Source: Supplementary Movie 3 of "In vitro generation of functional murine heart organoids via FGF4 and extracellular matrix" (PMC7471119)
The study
The authors grow embryoid bodies (EBs, balls of cells) from mouse embryonic stem cells under conditions meant to favour heart development, and compare the cultures with embryonic mouse hearts. In the standard protocol, EBs made from 1000-5000 cells over 4 days without LIF are placed on (not embedded in) a laminin-entactin gel, in serum-free medium with FGF4 (30-60 ng/ml). Other factors are added only from day 9.

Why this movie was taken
It follows the shape of one cultured EB by time lapse from day 2 to day 8 of this culture. The cells are presumably wild type under the standard conditions; the exact line and FGF4 dose are not given for this movie. It appears to be ordinary transmitted light in a single panel, with no fluorescent marker, so dark areas are thick or dense material. The cyan box at top right appears to be a clock, hard to read at this size; the frame interval is not stated. Yellow scale bar (bottom right) 100 µm. Many frames are repeats.

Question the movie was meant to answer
Does the shape of an EB change during this culture, and if so how and when?

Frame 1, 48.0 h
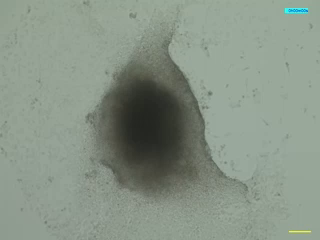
The embryoid body is a ball of differentiating mouse ES cells that has settled on a laminin-entactin gel, a matrix resembling the basement membrane around early embryonic tissues. In general, cells at the base of such a body grip laminin through integrins and crawl outward, while cadherin adhesion and actomyosin tension hold the rest together; its shape reflects the balance between the two, plus growth. FGF4 in serum-free medium is meant to support mesodermal and cardiac progenitors. The experiment asks whether the mass remodels itself over the next six days, with no further factors added in this window.

At day 2 (clock at zero) the body is already attached and no longer a simple sphere. A core roughly 300-400 µm across remains too thick to pass light, and thinner tissue surrounds it. This tissue extends into a tapering arm at one end and a broad, granular apron at the other, probably cells that have migrated onto the gel. Between these two extensions one flank forms a smooth, inward-curving edge facing nearly empty substrate, as expected of a cohesive sheet pulled taut between anchored ends, though a retracted gel margin could look similar. No chambers or beating can be judged from a single frame, and cell identities are unlabelled.

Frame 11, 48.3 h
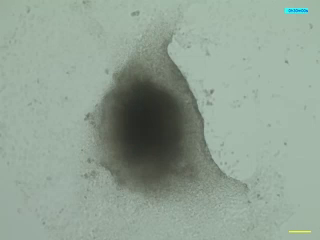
Over this half hour, going by the movie's clock (0h30m), the embryoid body essentially holds its shape. The smooth, inward-curving flank keeps its course between the arm and the apron, shifting by no more than about a cell's width, so the tissue is neither peeling off the gel nor rapidly rounding up. That fits a cohesive sheet whose tension is balanced by adhesion at its two ends, although a stable outline alone cannot show that tension is present.

The dense core keeps roughly the same size, and its slightly altered outline and the fainter arm tip cannot be read as compaction or retraction because illumination and focus also changed. Little change is expected: mouse ES cells typically take many hours to divide, and collective crawling often covers only micrometres to tens of micrometres per hour, so growth or spreading would barely register yet. Any remodelling here must be slower than this interval can resolve.

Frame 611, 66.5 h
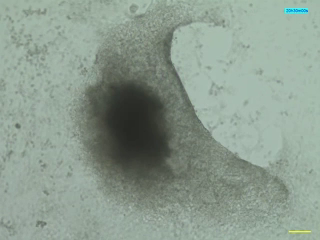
Over about 20 h by the movie's clock (now 20h30m), the embryoid body has spread into a crescent, advancing everywhere except along much of the flank facing the bare area. The tapering arm has nearly doubled in width and sent a hook around that area, while the apron's tip has moved outward by nearly 200 µm. On the opposite side, loose cells and debris stream away from the core together at about 9 µm/h, and one clump that leaves the body's edge travels more than 200 µm. Particles moving in step suggest a thin cell sheet carrying them, although a stretching gel surface could do the same. The fronts gain ground steadily at roughly 10 µm/h, plausible for collective crawling, with proliferation probably adding cells.

The upper flank hardly moves and its lower part advances less than the tips, so its concavity deepens mainly because the ends grow past it. A taut, non-migrating edge would do this, but rounded clear margins on the bare side keep a gel boundary or poorly adhesive patch plausible.

The dense core shifts about 70 µm away from this flank, leaving a wider band of thinner tissue between them. Cells are probably redistributing from the mass into the sheet; asymmetric traction could also displace the core. Nothing yet shows chambers or cardiac identity.

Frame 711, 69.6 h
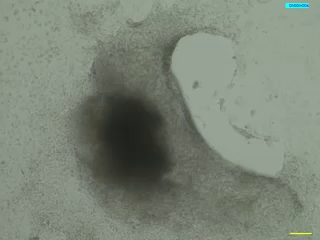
The embryoid body keeps spreading at its ends, and its tissue now gives the first hint of beating. From about 21h on the clock, colour fringes absent until now appear in the arm behind the hook, then along the flank, where they change hue between 22h and 23h30m while most gel debris stays neutral. If the camera records its colours in succession, they mark tissue that moved between exposures, which slow crawling cannot do. In the authors' separate video of beating day-3 tissue, such fringes lie on the moving margin, so local contraction is the likeliest cause; half-hourly frames cannot show its rhythm. In mouse embryos the first contractions also begin in the cardiac crescent (PMC5059139), but identity here is unlabelled.

By 23h30m the apron's tip has crept outward by roughly 40 µm, matching the earlier pace, while the core stays much the same. The clock then restarts at 0h00m with new framing, focus and light, so the last step has no rate and the core's paler shoulder is not evidence of lobing.

The bare area now has a visible far boundary, forming a bean-shaped clearing. This favours a gap in the gel, or a patch cells cannot grip, over the taut-edge explanation I gave first. The crescent may therefore partly reflect the substrate rather than intrinsic heart-like shaping.

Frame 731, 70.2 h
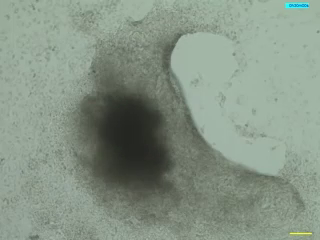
The embryoid body holds its shape over this half hour (clock 0h00m to 0h30m), with no sign of contraction, detachment or new lobing. The flank still follows the clearing's edge, and the cells have neither bridged the gap nor drawn back from it. This fits a boundary they cannot readily cross, although half an hour is too short to rule out slow advance.

The apron's rounded tip lies roughly 10 µm farther out. That is compatible with continued crawling at the earlier pace, or slightly faster, but a simultaneous change in focus and brightness shifts other edges by nearly as much, so I would not count it as measured migration. The core keeps its size and notched side facing the flank; its altered shading and the arm's paler tissue do not show cells thinning out or compacting. Growth and redistribution probably continue below what this interval resolves.

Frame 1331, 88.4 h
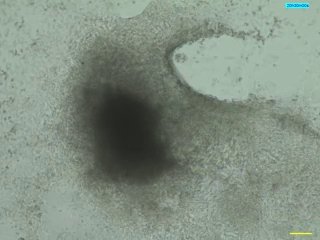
Tissue on the apron side has advanced into the clearing, turning the long concave flank into the lower wall of a narrow, blind-ended cleft. By the clock (0h30m to 20h30m), this margin moves roughly 300 µm: it barely shifts at first, advances at about 20 µm/h from 4 h to 17 h, then slows. The hook opposite gains only a thickened, ragged rim, and the bend between them moves little, so narrowing is one-sided. Away from the clearing, loose material still streams outward at about 9 µm/h, slowing to about 5 µm/h in the second half, so the outgrowth is radial as well.

This corrects my claim that the cells cannot readily cross this boundary. The steady advance fits collective migration, perhaps helped by proliferation and matrix the cells lay down. Traction dragging the gel edge inward is less likely, because debris beyond the clearing drifts away from the body. The apron looks paler and looser as it spreads, with scattered cells or debris ahead of its former smooth rim, suggesting a thinner, less cohesive front.

Colour fringes come and go, at about 6h along the flank and repeatedly in the arm, later in the apron too. Early regional beating would explain this, although the movements are still small.

The dense core barely changes in size. The emerging cleft is an open bay, and nothing shows it is a chamber.

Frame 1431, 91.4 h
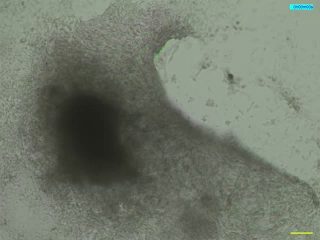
The apron's advance into the clearing continues more slowly until the recording ends, and is then largely reversed across the break. From 20h30m to 23h30m on the clock the cleft's lower margin gains another 50 µm or so, about 15 µm/h, and its blind end closes in by 30-40 µm. Colour fringes strengthen over these hours in the arm, then along the cleft's lower margin and within the apron, while gel debris stays neutral, as expected if contracting regions are growing or pulling harder. The clock then restarts at 0h00m with new framing and light, so the next change has no measurable rate.

Measured relative to the core, the cleft's lower margin has receded by roughly 100-150 µm and the hook is shorter. The blind end has instead moved tens of micrometres into the clearing. Together these shifts open the narrow cleft into a broad bay with a straighter, smoother and darker rim. A cohesive sheet under tension would probably do this, drawing in its projections and piling cells up at the edge. Disturbance during a medium change could also have freed the margin.

This revives the taut-edge explanation I had set aside and shows the cleft was not a lasting structure. The core keeps much the same size, so tissue has rearranged mainly at the periphery.

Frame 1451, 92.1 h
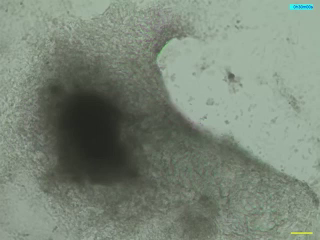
The embryoid body has settled into its broad-bay shape, and its blind end is probably beating. Over this half hour (clock 0h00m to 0h30m) the apron side neither retracts further nor starts back into the clearing, and the core keeps its size and notched side. If the earlier recession was a sheet recoiling after losing its grip, that movement seems to be over; recoil in other epithelia is usually done within minutes.

At both time points colour fringes outline the blind end and speckle the arm tissue behind it, while debris in the clearing stays neutral. Movement between colour exposures, confined to this region, would explain them better than drift of the whole field; local contraction is the likeliest source, but two frames show no rhythm.

The blind end's rim also lies about 10-15 µm farther into the clearing, while the debris beside it hardly moves. This continues the direction seen across the recording break and would fit tension or crawling flattening the curved margin. A rim caught at a different phase of a beat would give a similar shift, and brightness and focus changed too, so I treat the advance as provisional.

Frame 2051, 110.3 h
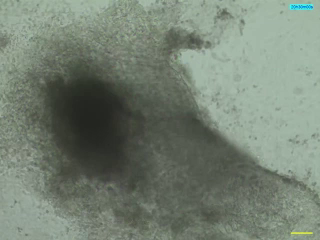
The embryoid body moves vigorously while it fills in its bay. Within about 2 h of the restart, colour fringes become far stronger than before and recur until about 19h, along the upper flank, the far flank and the tissue behind both, while core and debris stay neutral. Colour edges on the upper flank are displaced by up to 25 µm or so, sometimes opposite in sense to those on the far flank. Regional contraction, one part pulling as another is stretched, is the likeliest cause; rhythm remains unseen, and cardiac identity is unlabelled.

Over the 20 h (clock 0h30m to 20h30m), the upper flank creeps roughly 100-140 µm into the clearing at a fairly steady 5-7 µm/h, while the far flank shifts much less. This supports the blind-end advance I held as provisional. Crawling or edge tension pulling a concave rim straight could each explain it. Outflow of loose material on the opposite side has almost stopped. Loose cells cross the corner beneath the hook, which condenses into a ragged clump. A sharp line now runs inside a thin outer fringe of cells, possibly a taut cell bundle or a fold.

The tissue between core and flank darkens into a broad wedge, suggesting thickening. The core becomes more oval, so remodelling is no longer mainly peripheral, although softer focus may exaggerate this. No chamber is shown.

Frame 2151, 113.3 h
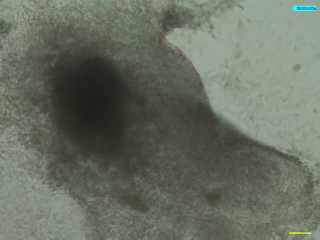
Until the recording breaks, the embryoid body holds its new outline while its flanks keep moving: from 20h30m to 23h30m on the clock, the core, hook and clearing show no net advance or retreat. The fringes vanish at 20h30m, then return from 21h30m along both flanks and in the tissue behind them, with hues that change from one time point to the next, while the hook and loose debris stay mostly neutral. The position of the upper flank also jumps by tens of micrometres between time points without net gain. Both fit tissue caught at different phases of a beat, as I proposed earlier, rather than crawling; half-hourly frames still cannot show rhythm.

The clock then restarts at 0h00m with new framing, focus and light, so later differences have no rate. Fringes are faint now and limited to the upper flank. Relative to the core, the upper flank bulges by roughly 30 µm, while the margin below it dips inward by a similar amount, making an S-shaped rim. The ragged outer fringe of cells has given way to a smooth edge, so its cells were probably incorporated or washed off. The core looks rounder but similar in size; neither a chamber nor cardiac identity is established.

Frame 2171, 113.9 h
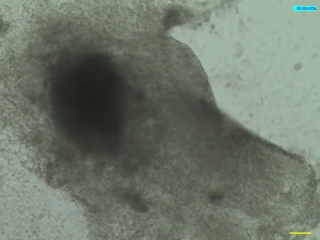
The embryoid body's flank now sits roughly 25-30 µm farther into the clearing after half an hour on the clock (0h00m to 0h30m), while loose debris shifts by only a few micrometres. The upper bulge and the dipping margin below it move outward by nearly the same amount, so the tissue between core and flank has been displaced or stretched as a whole.

If continuous, this would be 50-60 µm/h, about ten times the earlier creep and fast for a cohesive crawling sheet or for growth. A slow release of tension, or settling of tissue and gel after handling, explains it most simply: it follows a recording break, and it is uniform along the rim. Contractions earlier displaced the upper and lower flank in opposite senses.

A frame caught mid-contraction followed by a relaxed one is still possible, because the faint fringes of the first frame have disappeared in the second. They were slight, however, and two frames cannot tell a lasting shift from a beat. Part of the inward dip I described at 113.3 h may have been temporary. No chamber is visible.

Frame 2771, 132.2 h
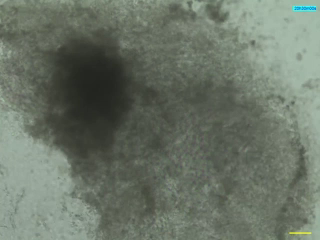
The embryoid body erases its bay: cells stream past the smooth flank and leave a broad, convex front. Over the first 10 h or so (clock 0h30m to 20h30m) the flank mainly straightens, while the apron's end draws in by roughly 50 µm. Granular cells then appear beyond its lower half, with the old sharp line briefly persisting inside them higher up. The front then advances about 200-250 µm at 20-25 µm/h, matching the apron's earlier pace. This suggests cohesive edge tension gave way to crawling by looser cells, with proliferation probably contributing.

Colour fringes are strongest along the flank at about 4h30m to 6h, with upper and lower segments displaced in opposite senses, and fade there by about 11h as the edge loosens. In the tissue interior they persist, waxing and waning to the end, while core and debris stay largely neutral. Contraction therefore probably continues in the sheet after its margin has stopped being a taut, moving edge, though rhythm and cell identity remain unproven.

Behind the core, tissue withdraws by tens of micrometres, leaving strand-like remnants and shifting the body's mass toward the former bay. The core barely moves, and no chamber is evident.

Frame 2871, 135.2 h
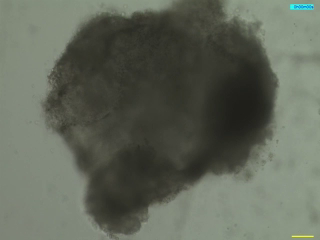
The embryoid body changes from a spread sheet into a compact, lobed mass, but the transition falls within a recording gap. From 20h30m to 23h30m on the clock its front and core barely move. Colour fringes alternate between the tissue beside the core and the tissue nearer the front, sometimes vanishing, while debris stays neutral. This fits patches contracting at different moments, without proving rhythm or cardiac identity.

After the clock restarts at 0h00m, the tissue, formerly wider than the field, is a dark body about 1.1 mm across with clear space around most of it. No landmark can be followed across the break, so I am assuming this is the same body. If so, its cells have probably lost grip on the gel and drawn together under actomyosin tension, thickening the sheet; beating or a medium change could have helped free it. The looser edge I described at 132.2 h therefore did not mean the tissue had lost its tension.

The dense region, presumably the old core, now lies at one margin, so the body may have turned or folded. A smaller lobe joins it across paler tissue, which could be a cavity, a fold or simply thinner tissue.

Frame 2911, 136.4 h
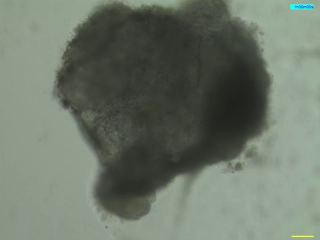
The embryoid body is still tightening after its collapse, so the contraction did not end within the recording gap. Over this hour (clock 0h00m to 1h00m) its width falls by roughly 75 µm, about 7%. Around two-thirds of that comes in the first half hour, although a focus change makes the first step less certain. The mass and its smaller lobe also shift together across the gel, while background marks move much less. This fits tissue only loosely held down, shrinking under actomyosin tension as the recoil slows.

A taut cord or folded edge now spans the notch between the lobes, probably under tension. The paler tissue behind it appears granular, which favours a thin cellular web over an empty cavity, though a chamber wall could look similar. The smaller lobe's end has become a smooth, translucent cap, possibly thin-walled. A streak trailing from the lower margin may be a tether or a wrinkle in the gel.

Beating cannot be judged here: colour fringes now also edge nearby debris.

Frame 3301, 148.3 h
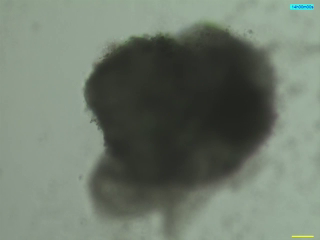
The embryoid body finishes compacting and becomes a thicker, rounder mass. Between 1h00m and about 5h30m on the clock its width falls by roughly 110 µm, mostly in the first two hours, then plateaus, as expected when actomyosin tension meets resistance from packed tissue. The paler web darkens and its taut edge merges into a shallow notch, so that area has not persisted as a clear cavity. The core stands out less because surrounding tissue has probably thickened.

From about 7h30m the body mainly shifts and perhaps tilts: its upper margin recedes while the smaller lobe moves outward the same way and loses focus. Loose anchorage would permit this. The lobe's paler centre could be a lumen or just thinner tissue.

Colour fringes have opposite hues on opposite flanks and swap sides between 7h30m and 9h30m, while background marks stay largely neutral. A fixed lens error would not reverse; the whole body rocking between exposures would. This strengthens the case for beating, though rhythm and cardiac identity remain unproven.

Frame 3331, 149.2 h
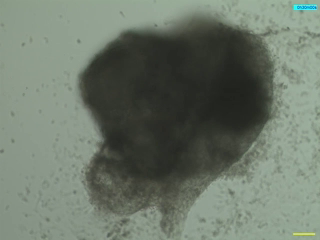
The embryoid body keeps its compact, two-lobed form across the recording break and through the next half hour (clock 0h00m to 0h30m). Its width stays near 880 µm, so the plateau in compaction has held, and any edge shifts are too small to separate from refocusing.

The new focal plane lies nearer the gel and shows how the mass is held. Granular tissue runs down from its underside into a stalk with a smooth, inward-curving edge, so the streak I left open as a tether or gel wrinkle is evidently cellular. It probably anchors the body while actomyosin tension pulls the edge taut. The opposite upper margin has blurred as this base sharpened, suggesting that it is raised off the gel and supporting the tilt.

The smaller lobe now looks granular and ragged, so the smooth, thin-walled cap I suggested at 136.4 h was probably a focus effect. Its small pale centre remains unresolved. Scattered cells or debris on the gel may be remnants of the retracted sheet. The opposing colour fringes have largely gone, so beating gains no further support.

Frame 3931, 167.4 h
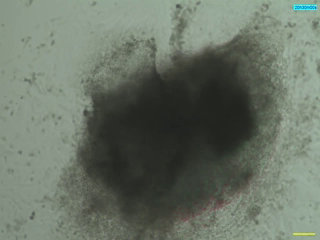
The embryoid body re-anchors and spreads again after its collapse, while its centre stays thick. By the clock (0h30m to 20h30m), the concave edge beside the stalk is largely filled within about 4 h, and stalk and smaller lobe merge into a granular skirt. The upper margin instead recedes about 150 µm until 10h30m, then sends out a fan that advances fastest, at roughly 20 µm/h, between 14h and 17h30m. This order supports the raised, tilted margin I inferred: that side probably settled onto the gel before its cells could crawl. A sharp-edged notch separates the fan from its neighbour, perhaps held by a taut cell bundle.

The two-lobed outline gives way to an oval mass with a thin skirt. Paler tissue beside the core, bounded by a dark crease, could be a cavity, fold or thinner region.

Colour fringes return on opposite flanks by 7h, and at 20h30m along the skirt's junction with this paler tissue, while most debris stays neutral. Regional beating is therefore plausible, but rhythm remains unproven.

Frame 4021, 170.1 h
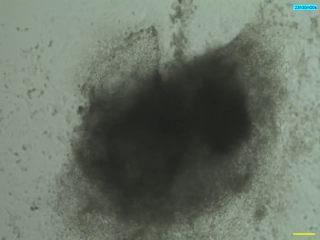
The embryoid body keeps spreading into a thin sheet around a thick centre, with the fan still leading. By the clock (20h30m to 23h30m), the fan's tip beside the notch advances roughly 55 µm, close to its earlier 20 µm/h, while the notch base hardly moves. The notch therefore deepens because cells crawl past a nearly fixed point, and the fan's edge there stays straight, as a taut cell bundle might hold it. Tissue at the fan's base becomes paler, so the mass is probably feeding cells into the sheet. The core keeps its size, and the crease beside the paler tissue fades, giving no support for a lasting cavity.

Fringes repeatedly mark the same strip where the skirt meets this tissue, changing hue at 20h30m, 21h30m, 22h and 23h and vanishing between, while debris stays neutral. Intermittent displacement caught at different phases explains this better than lens error, strengthening the case for localized beating. Half-hourly sampling still cannot establish rhythm, and cardiac identity remains unlabelled.

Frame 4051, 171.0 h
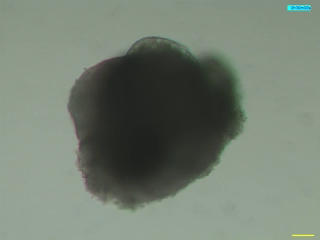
The embryoid body has again changed from a spreading sheet into a compact, lobed mass, this time across a recording break (clock restarts at 0h00m), so no rate can be given. As before, I assume it is the same body, because no landmark carries over. Skirt and fan are gone, leaving a body a little over 800 µm across. The skirt's cells probably either recoiled into it under actomyosin tension or were left behind on the gel. The sharp debris has vanished too, so washing or transfer to fresh gel may have freed the body.

A smooth dome about 300-350 µm wide now bulges from one side, its thin wall outlining translucent contents. This is the best evidence yet for a fluid-filled space and tempers my doubt at 170.1 h about a lasting cavity. It could be a chamber, but embryoid bodies also commonly form yolk-sac-like cysts.

By 0h30m the ragged lower margin is slightly smoother and drawn in by roughly 10-20 µm, partly through whole-body movement. Opposing fringes reappear, but a loosely held body could simply drift between exposures, so beating remains unproven.

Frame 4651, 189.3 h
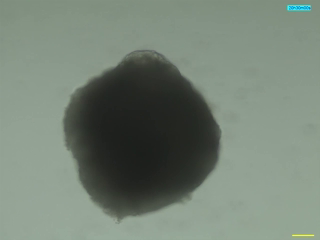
The embryoid body compacts into a rounder, denser mass and, unlike after its earlier collapse, sends out no new skirt. By the clock (0h30m to 20h30m) its width falls by roughly 90 µm, about a third of it in the first 3.5 h and half by about 5 h, and nearly levels off by about 15h, while its length hardly changes. Actomyosin tension and cadherin adhesion are probably drawing in the lobes: the side shoulder flattens, the opposite notch shallows, ragged margins smooth and paler tissue darkens as it thickens. A small, blurred vesicle-like bleb appears at the shoulder by 7h, then fades from view.

The thin-walled dome persists throughout, which favours a closed, fluid-filled space over a passing fold, but it narrows slightly rather than inflating. Its wall often looks doubled or creased, as a two-layered or slackening sac might. Chamber or cyst remains open.

The opposing fringes swap sides by 7h and vanish between, while debris stays neutral; the steady drift I offered at 171.0 h would not reverse. At first both sides shift together, as in rocking of the whole body. Near 18h the movement is different: dome and neighbouring flank shift in opposite senses while the far flank hardly moves. Regional contraction is therefore more plausible, though rhythm remains unproven.

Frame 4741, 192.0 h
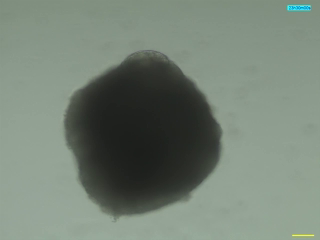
The embryoid body has reached a stable, compact shape by the end of the record. From 20h30m to 23h30m on the clock its width stays near 740 µm, the dome persists, and no skirt regrows, so cohesion and tension probably still outweigh spreading.

Brief movement continues within this fixed outline. Fringes mark the flank beside the dome at 21h and 22h, take the opposite hue at 22h30m and 23h, and are absent at 21h30m and 23h30m, while debris stays neutral. When they are strong, the dome's wall is displaced by about 10 µm in the opposite sense: the dome bulges out as the flank pulls in, and the far flank hardly moves. Shifting or rocking of the whole body would not do this. A contracting flank that squeezes fluid or soft tissue into a yielding dome would, so regional contraction is now the best explanation. Rhythm and cardiac identity still need faster imaging and markers.

Overall, the body's shape changed strongly, through repeated spreading and compaction to a dense mass with a thin-walled dome. Several transitions fell in recording gaps, so handling may have contributed, and the dome could be a chamber or a cyst.

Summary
The embryoid body behaves as a cohesive tissue whose cells crawl outward on the laminin gel while adhesion and, presumably, actomyosin tension pull it together. From about 48 to 91 h it spread from a thick core into a thin sheet, outward on most sides at about 10 µm/h and into the clearing at about 20 µm/h, enclosing a cleft. Across a recording break near 91 h the cleft opened into a broad bay. The sheet then straightened this margin and crossed it by 132 h. From about 67 h, and most strongly at 92-120 h, parts of the sheet made brief movements that are probably contractions. Near 135 h, across another break, the sheet became a compact, lobed body that kept tightening for about 5 h, narrowing by nearly 200 µm. From 149 to 170 h it re-anchored and spread a skirt and fan. By 171 h it was compact again, with a translucent, thin-walled dome, and it rounded up without respreading, reaching about 740 µm wide at 192 h. The clock restarts at each recording and its runs add up to about 158 h, so the times given are approximate. Growth probably contributed but was not measured.

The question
Yes, the body's shape changes strongly, but the movie answers how and when only partly. It went from an attached core with extensions (48.0 h) to a crescent (66.5 h), a sheet with a cleft (88.4 h), a broad sheet with an S-shaped margin (113.9 h), a compact, lobed mass on a stalk (149.2 h) and a rounded mass with a dome (192.0 h). The authors describe this sequence as a cardiac crescent-like structure, a heart tube and a looping heart tube. A crescent outline is visible, although it follows a clearing in the substrate; I could not recognise a tube or its looping. Spreading, later tightening and final rounding were recorded directly. Both large collapses and the dome's first appearance fell in recording gaps, so their onset, speed and independence from handling are unknown, and the body's identity across those gaps is assumed. One unlabelled body cannot show whether the changes are typical or FGF4-dependent.

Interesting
Colour fringes marked tissue strips from about 67 h and changed hue between time points, while debris mostly stayed neutral. In the authors' separate video of beating day-3 tissue, the margin that beats carries the same fringes, because the colours are recorded out of step. I am fairly confident that they report brief regional movement, and moderately confident that it is beating; in mouse embryos contraction also starts in the crescent, before the heart tube (PMC5059139). Fast video with calcium imaging, with and without a contraction blocker, would test this and give the rhythm.

The thin-walled dome persisted from 171 to 192 h, and near the end it bulged out as the neighbouring flank pulled in. I am fairly confident it encloses fluid or soft contents moved by that flank, but it could be a cardiac chamber or a yolk-sac-like cyst squeezed passively. The authors' day-11 organoid carries a larger translucent sac that also deforms rhythmically. Optical sections stained for cardiac troponin T, endothelial PECAM1 and the visceral-endoderm marker AFP would help distinguish them.

The sheet twice became compact, and after the first collapse continued tightening at a slowing rate before respreading. Tension may overcome substrate grip, with reattachment permitting spreading again. I am confident of the recorded tightening, but not of what triggered either collapse. Uninterrupted imaging, mock medium changes, myosin inhibition and varied laminin would separate handling, tension and adhesion.

